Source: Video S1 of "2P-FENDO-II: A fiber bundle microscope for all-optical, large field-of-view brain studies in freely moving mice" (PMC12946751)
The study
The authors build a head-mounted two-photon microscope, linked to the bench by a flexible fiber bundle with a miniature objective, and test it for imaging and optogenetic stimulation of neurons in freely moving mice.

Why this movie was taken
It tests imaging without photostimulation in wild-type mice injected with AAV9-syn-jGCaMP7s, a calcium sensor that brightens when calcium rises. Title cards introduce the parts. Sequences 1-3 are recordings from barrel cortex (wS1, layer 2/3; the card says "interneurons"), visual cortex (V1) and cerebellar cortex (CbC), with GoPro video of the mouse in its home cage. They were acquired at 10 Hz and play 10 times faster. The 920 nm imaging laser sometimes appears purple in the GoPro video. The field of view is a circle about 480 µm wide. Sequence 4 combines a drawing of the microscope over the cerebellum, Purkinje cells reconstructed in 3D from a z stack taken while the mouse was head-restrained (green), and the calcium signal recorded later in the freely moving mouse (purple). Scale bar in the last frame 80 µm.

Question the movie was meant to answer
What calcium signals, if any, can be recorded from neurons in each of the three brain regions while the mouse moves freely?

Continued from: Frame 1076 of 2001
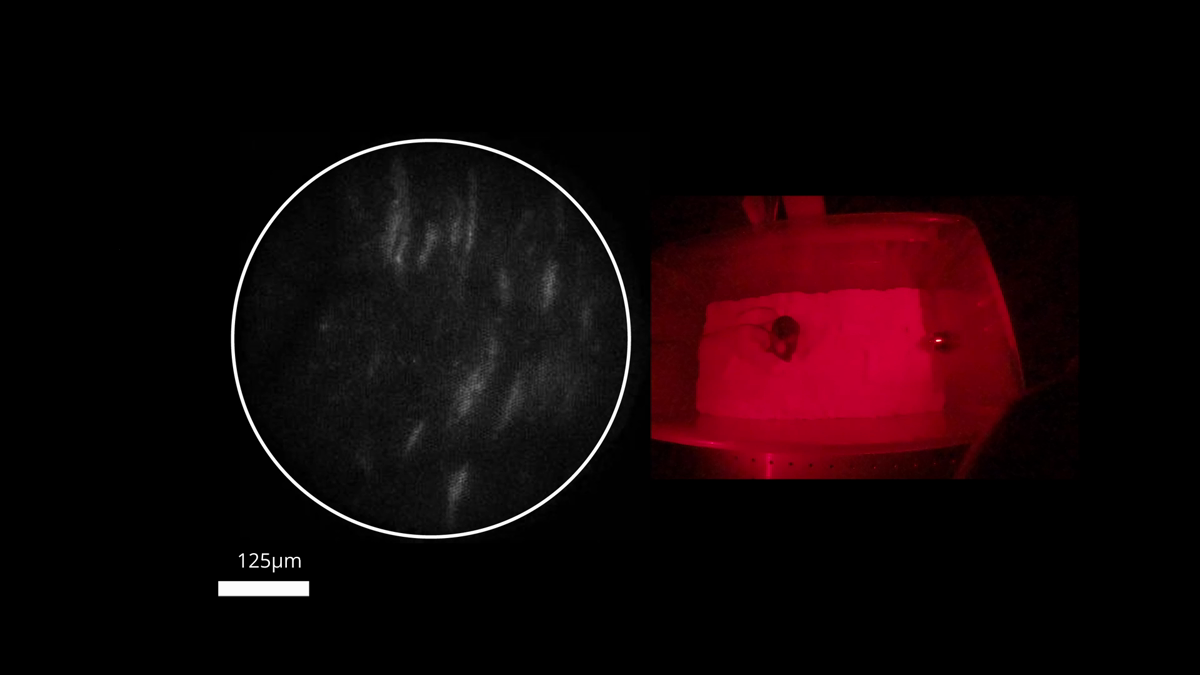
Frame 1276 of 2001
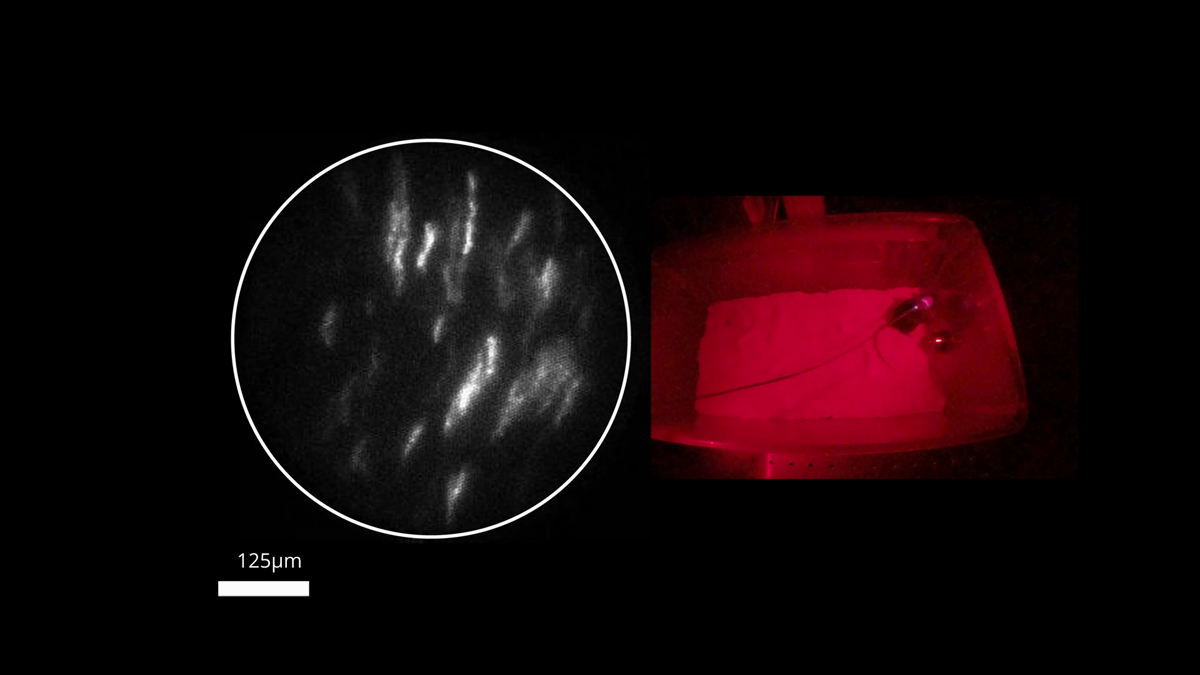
Purkinje cell dendrites now show their own calcium signals, a few fans at a time at first, then in repeated joint rises with lulls between. Early on, one fan near the field's edge flares and fades, while another roughly 140 µm away takes its own course. Two small fans elsewhere then brighten together. In the second half most labelled fans rise together about three times, and between these rises the fans go dim, most clearly just before the last one, which is the broadest. Because the fans hold position and signal rises along much of their length, climbing fibre-driven complex spikes are the likely source. Parts of the widest band also light separately, which fits several adjoining cells, though parallel fibre input could add local calcium.

The joint rises fit shared olivary drive, known to be strongest between neighbouring dendrites (PMC4158287), perhaps during movement or arousal. Slow jGCaMP7s can merge nearby events, and focus could still affect many fans together. Joint rises come while the mouse is at opposite ends of the cage, and a lull comes at one of those ends too, so place alone does not explain them.

Faint bands now emerge on the nearly dark side, so some Purkinje cells there do carry sensor; low calcium or poor focus probably hid them before.

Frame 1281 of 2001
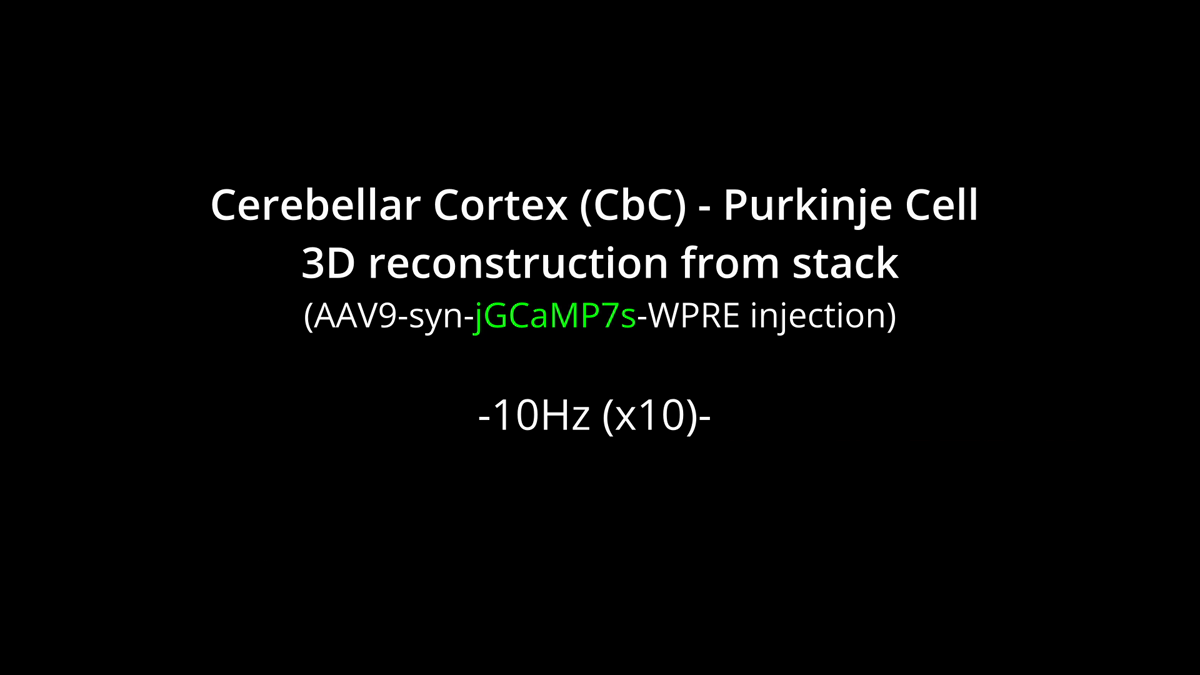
The system is still the cerebellar cortex, but the question moves from when Purkinje dendrites signal to how they are built in depth. Only the title card is present, so no new activity can be judged. The last view still held many fans bright together, plus one broad, diffuse patch too wide for a single edge-on fan, probably overlapping neighbours or a fan tilted into the imaging plane.

Each Purkinje cell has one soma in a single-cell layer beneath the molecular layer, and its dendrites climb from there toward the brain surface. One plane therefore cuts only a slice of each tree. Depth could show whether short bands belong to separate cells or are pieces of one, which matters because a climbing fibre excites the whole tree: bands of one cell flashing together would not be synchrony between cells. The stack's jGCaMP7s brightness also depends on calcium, so quiet cells may be missing.

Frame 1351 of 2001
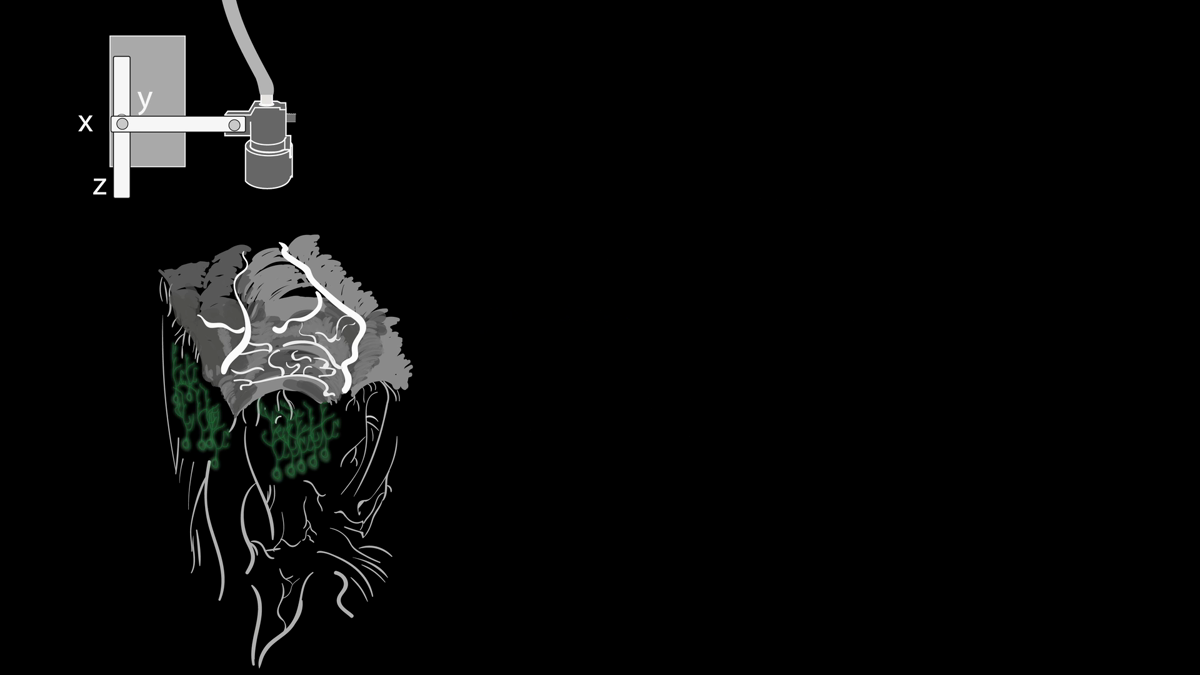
The cerebellar cortex appears here only as a drawing, so this interval adds anatomy but no new evidence of activity. Purkinje cells are drawn with their somata in a row and their dendrites branching up toward the brain surface, the arrangement described earlier. In mice the molecular layer holding those dendrites is roughly 150-200 µm deep, so moving focus along z should follow one cell from its upper branches toward its soma. The drawing shows broad trees on both cut faces, so it is not a guide to how flat or aligned the real fans are.

Vessels branch over the surface and others run down into the tissue, supplying the oxygen and glucose that dendritic calcium pumping demands. Because blood absorbs and scatters light, surface vessels can hide cells below. That offers another possible reason for the nearly dark side of the earlier recording, though this schematic cannot test it. The objective still sits above the tissue on its x-y-z holder.

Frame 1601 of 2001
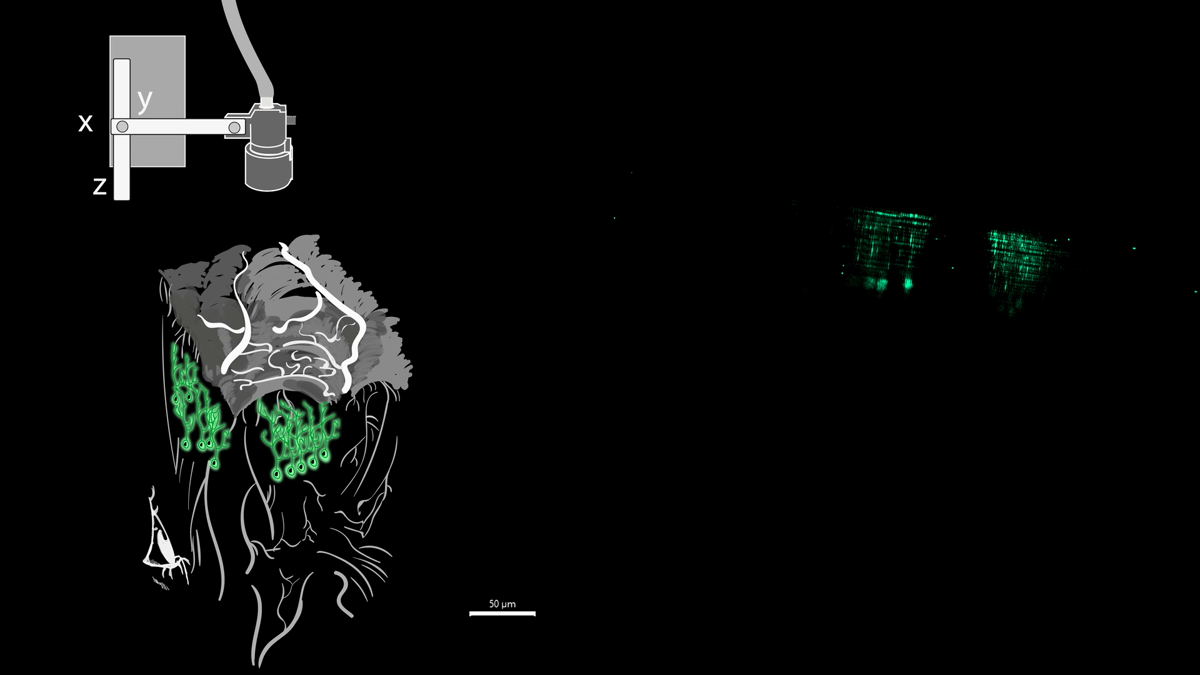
Labelled Purkinje cells now appear in depth, reconstructed from the head-restrained mouse, and their real structure supports the identification made from band shape. In side view, two clumps of jGCaMP7s-filled dendrites stand next to each other. Beneath one, at least three compact bright bodies lie level with each other, as somata in the single Purkinje layer should. This clump therefore probably holds several cells, so some neighbouring bands could belong to different cells. Fainter swellings under the other clump may be deeper somata or ones with less sensor or calcium.

By the view's scale bar the trees span only about 65 µm, but the bodies then measure only about 7 µm across. Mouse Purkinje somata are known to be nearer 20 µm, so the bar probably understates sizes here, and the trees may fill much more of the molecular layer than it suggests. Their flat tops suggest the stack began partway down, though viewing angle may shorten them. The fine crosswise lines are the separate planes, not branches.

Before this, the drawing steps one imaging plane down through the trees, cutting short parallel bands above and round somata below, which is how one cell should change outline with depth. The stack shows structure, not new activity.

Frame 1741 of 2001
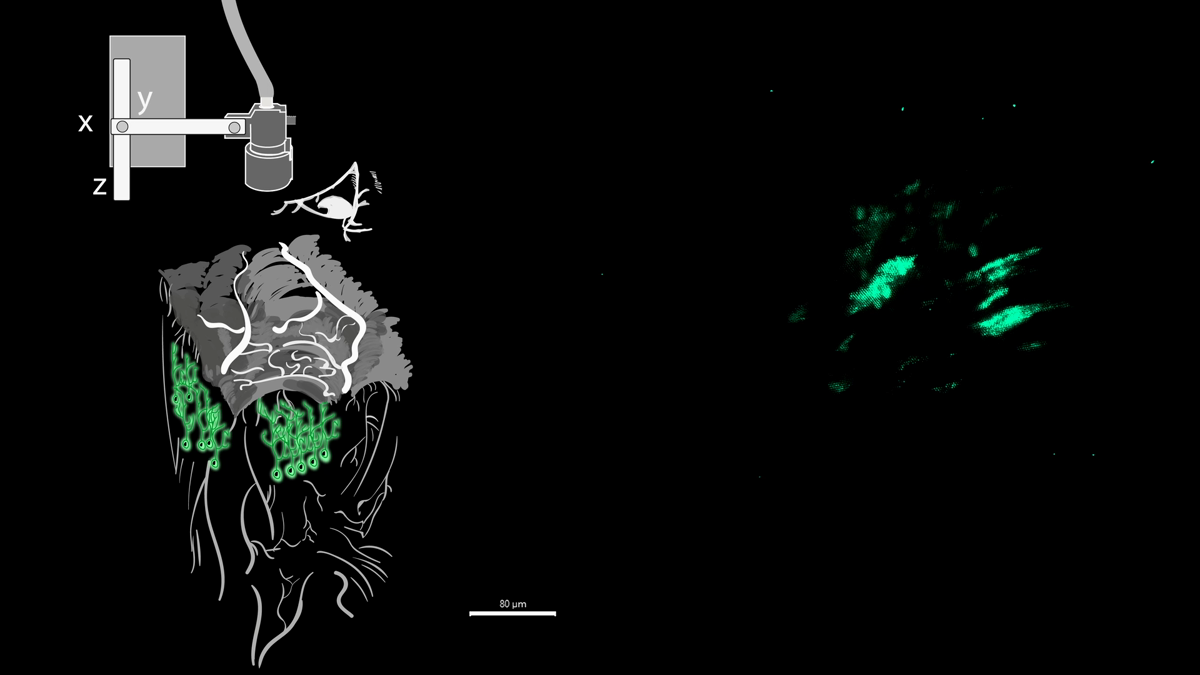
The Purkinje cells themselves do not change here. The reconstruction turns from side to surface view, showing that their dendrites form tall, thin sheets, deep along z but narrow across. This is direct 3D evidence that the bands in the live recording are fans cut edge-on. Seen from above, the fans are also laid out like those of the live cerebellar recording, turned and mirrored, so these are very probably the same cells.

That match lets the live recording set the scale: it makes the fans about 1.6-1.8 times larger than the bar in this view suggests. One clump from the side view separates into at least three roughly parallel fans about 40-45 µm apart, the longest about 130-150 µm, so it probably holds several cells. The other stays one band of similar length, yet as it tilts, compact bodies lie along the band's length. If these are Purkinje somata, fans probably adjoin or overlap in almost one plane, so a whole band flashing in the movie need not be a single cell.

The two groups run at different angles, perhaps because the folium curves, though perspective may exaggerate this. Fainter patches around them probably mark cells with less sensor or lower calcium, or fans only partly captured.

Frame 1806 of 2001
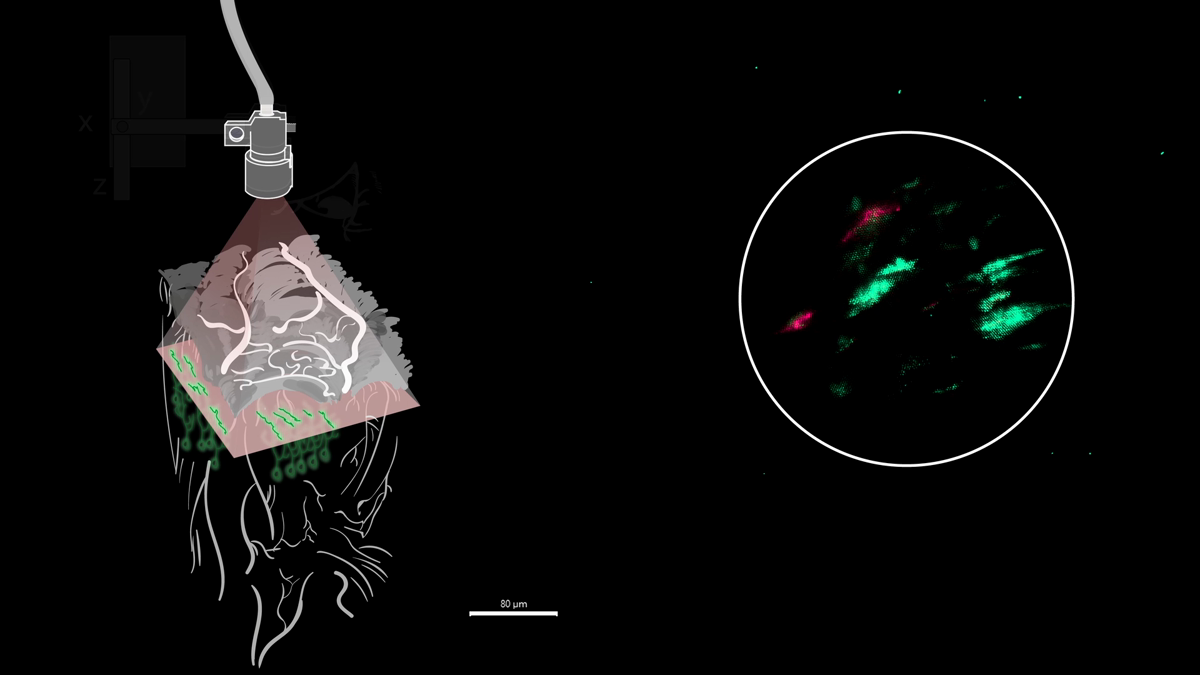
Purkinje dendrites recorded in the freely moving mouse now signal over the structure mapped under head restraint, as the drawing sets a single imaging plane across their trees. The outlying fan lights first, alone, then a band about 200 µm away joins as it fades. The same fans in the same order flared early in the cerebellar recording, so this looks like that recording shown again, turned, mirrored and faster, rather than a new bout of activity. What the overlay adds is the identity of the fans: the live bands fall on cells whose shape in depth is known.

Both active bands lie where the stack held only faint patches, so those patches probably mark Purkinje cells that were low in calcium or only partly captured then. The brightest mapped fans show no clear calcium signal at this moment, so stack brightness does not tell who is active now. Flashes of whole bands fit separate complex spikes, although display thresholds or the bright structural signal could hide weaker responses.

The circle encloses nearly the same field as the live recording. The scale bar would make it only about 300 µm wide, so the bar is too small for this view and the larger sizes taken from the live recording hold.

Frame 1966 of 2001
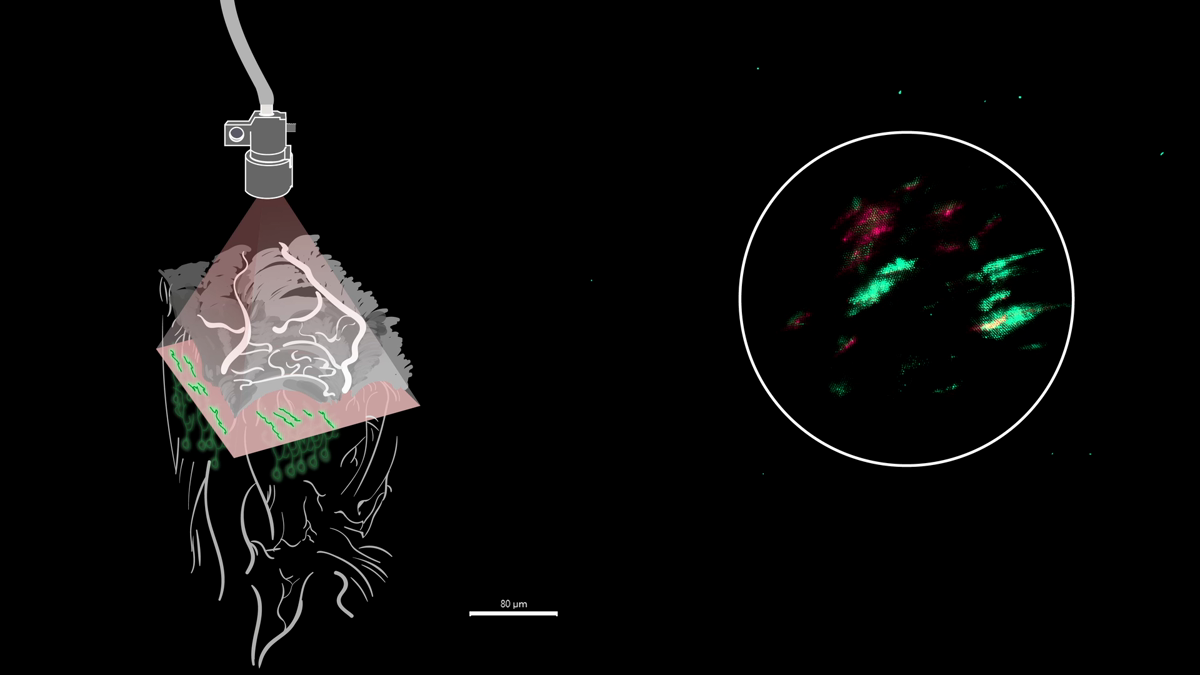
Purkinje cells across the mapped patch keep changing which fans signal, from one or two to many together and back. As the outlying fan fades, the large central band flares with fans beside it, then two small fans light, then many at once; single fans and small groups follow, and late in the interval most of the patch is active again. The first part follows the cerebellar recording event for event at about twice the pace. The rest does not match anything shown before, so it is probably another stretch from the same animal and adds further examples. The brightest mapped fans, quiet before, do signal.

Membership keeps changing: the outlying fan is active with the upper group at one moment and without it soon after. This fits separate complex spikes with variable olivary synchrony, although slow jGCaMP7s can merge nearby events.

In the clump resolved into parallel fans, members light at different times, and the central band can light along only part of itself. The same fans and band segments also rise separately in the earlier recording, where no structural signal lies over them, so this is not just masking. It supports several cells per clump, though local parallel fibre input could contribute.

Most signals match mapped structure, so the cells mapped under restraint were very probably found again in the moving mouse. A few appear where the stack was nearly dark, probably cells then low in calcium or missed.

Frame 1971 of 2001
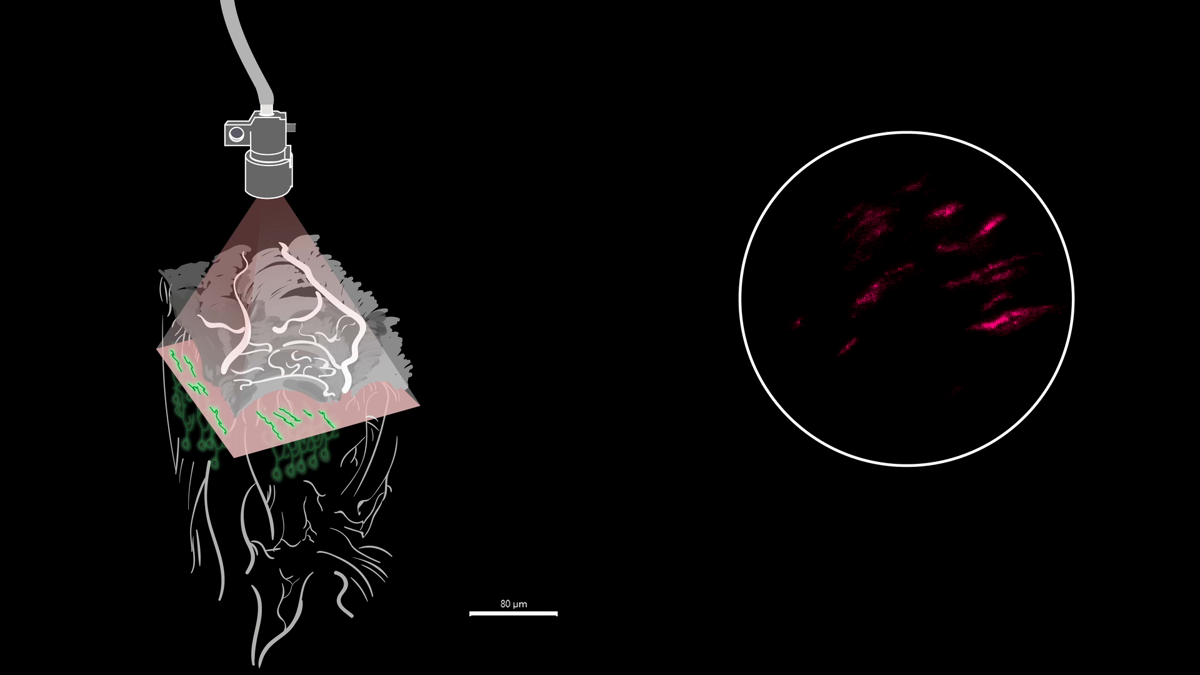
Purkinje dendrites carry calcium signal in about a dozen fans at once. They appear together in the single step that removes the structural map, so their sudden appearance is partly unmasking and rescaled display rather than a burst starting now. The signal itself is probably real joint activity: the same fans, including the parallel fans and a weaker central band, light together in one of the joint rises of the cerebellar recording, caught here as it begins to fade. Shared climbing fibre timing is the likely source. Little changes within this short interval, so it cannot give complex spike timing.

With the map gone, the resolved parallel fans all show signal, as does most of the central band, so the bright structure had been hiding some weaker calcium signal.

The shared layout of map and calcium signal supports the view that the same cells were found again in the moving mouse. One fan, faint in the stack, now ranks among the brightest, while several faint mapped patches show almost no signal. Those cells may be inactive at this moment, weakly labelled or outside the recorded plane.

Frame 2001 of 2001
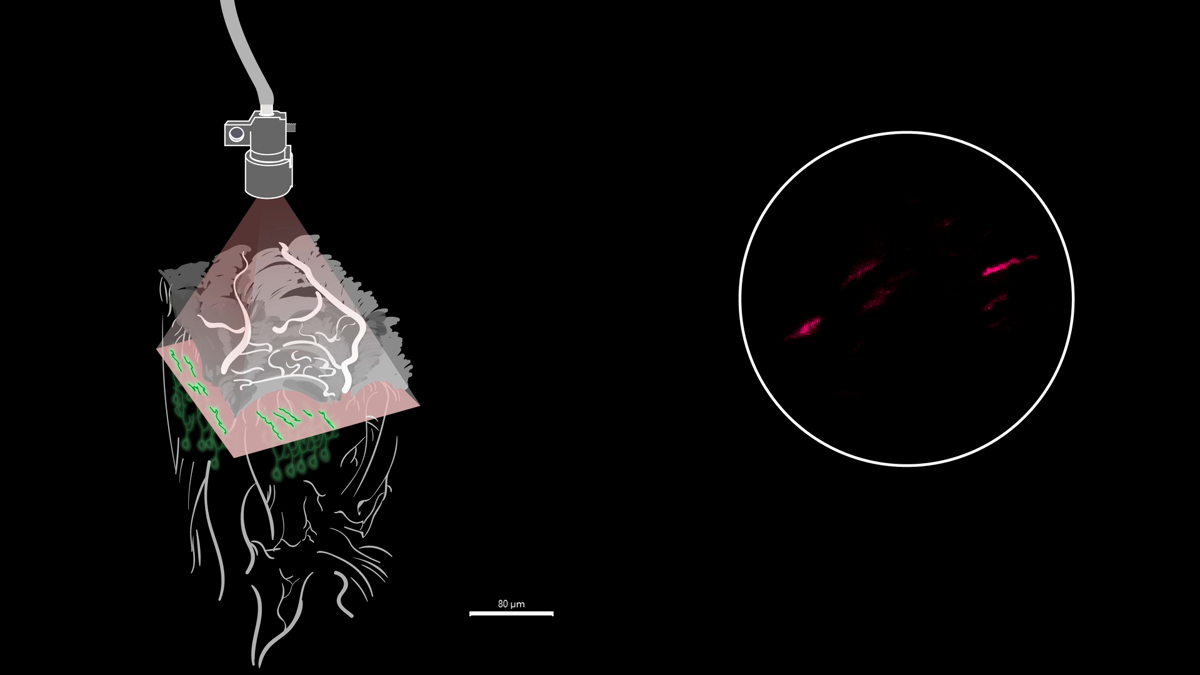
Purkinje dendrites fall quiet nearly together, then a few fans signal separately, each at its own moment. The joint fade fits calcium clearance after shared input. The same fade and the same next fans appear in the earlier cerebellar recording, with no map to remove, so it is probably not a display effect. This last stretch seems to replay that moment more slowly.

After the lull, one long fan and another beside the central band brighten in the same step. The second soon fades while the long fan stays bright, and the outlying fan, only a small spot in the earlier burst, then lights along most of its length. In the earlier recording this led straight into another joint rise across most fans, so these cells may be the first members of a shared event rather than independent ones. With the fans holding position, climbing fibre-driven complex spikes with changing olivary synchrony explain this better than tissue movement.

The movie therefore shows resolvable signals in all three regions: somatic in barrel cortex and V1, dendritic in cerebellum. It does not establish their behavioural drivers.

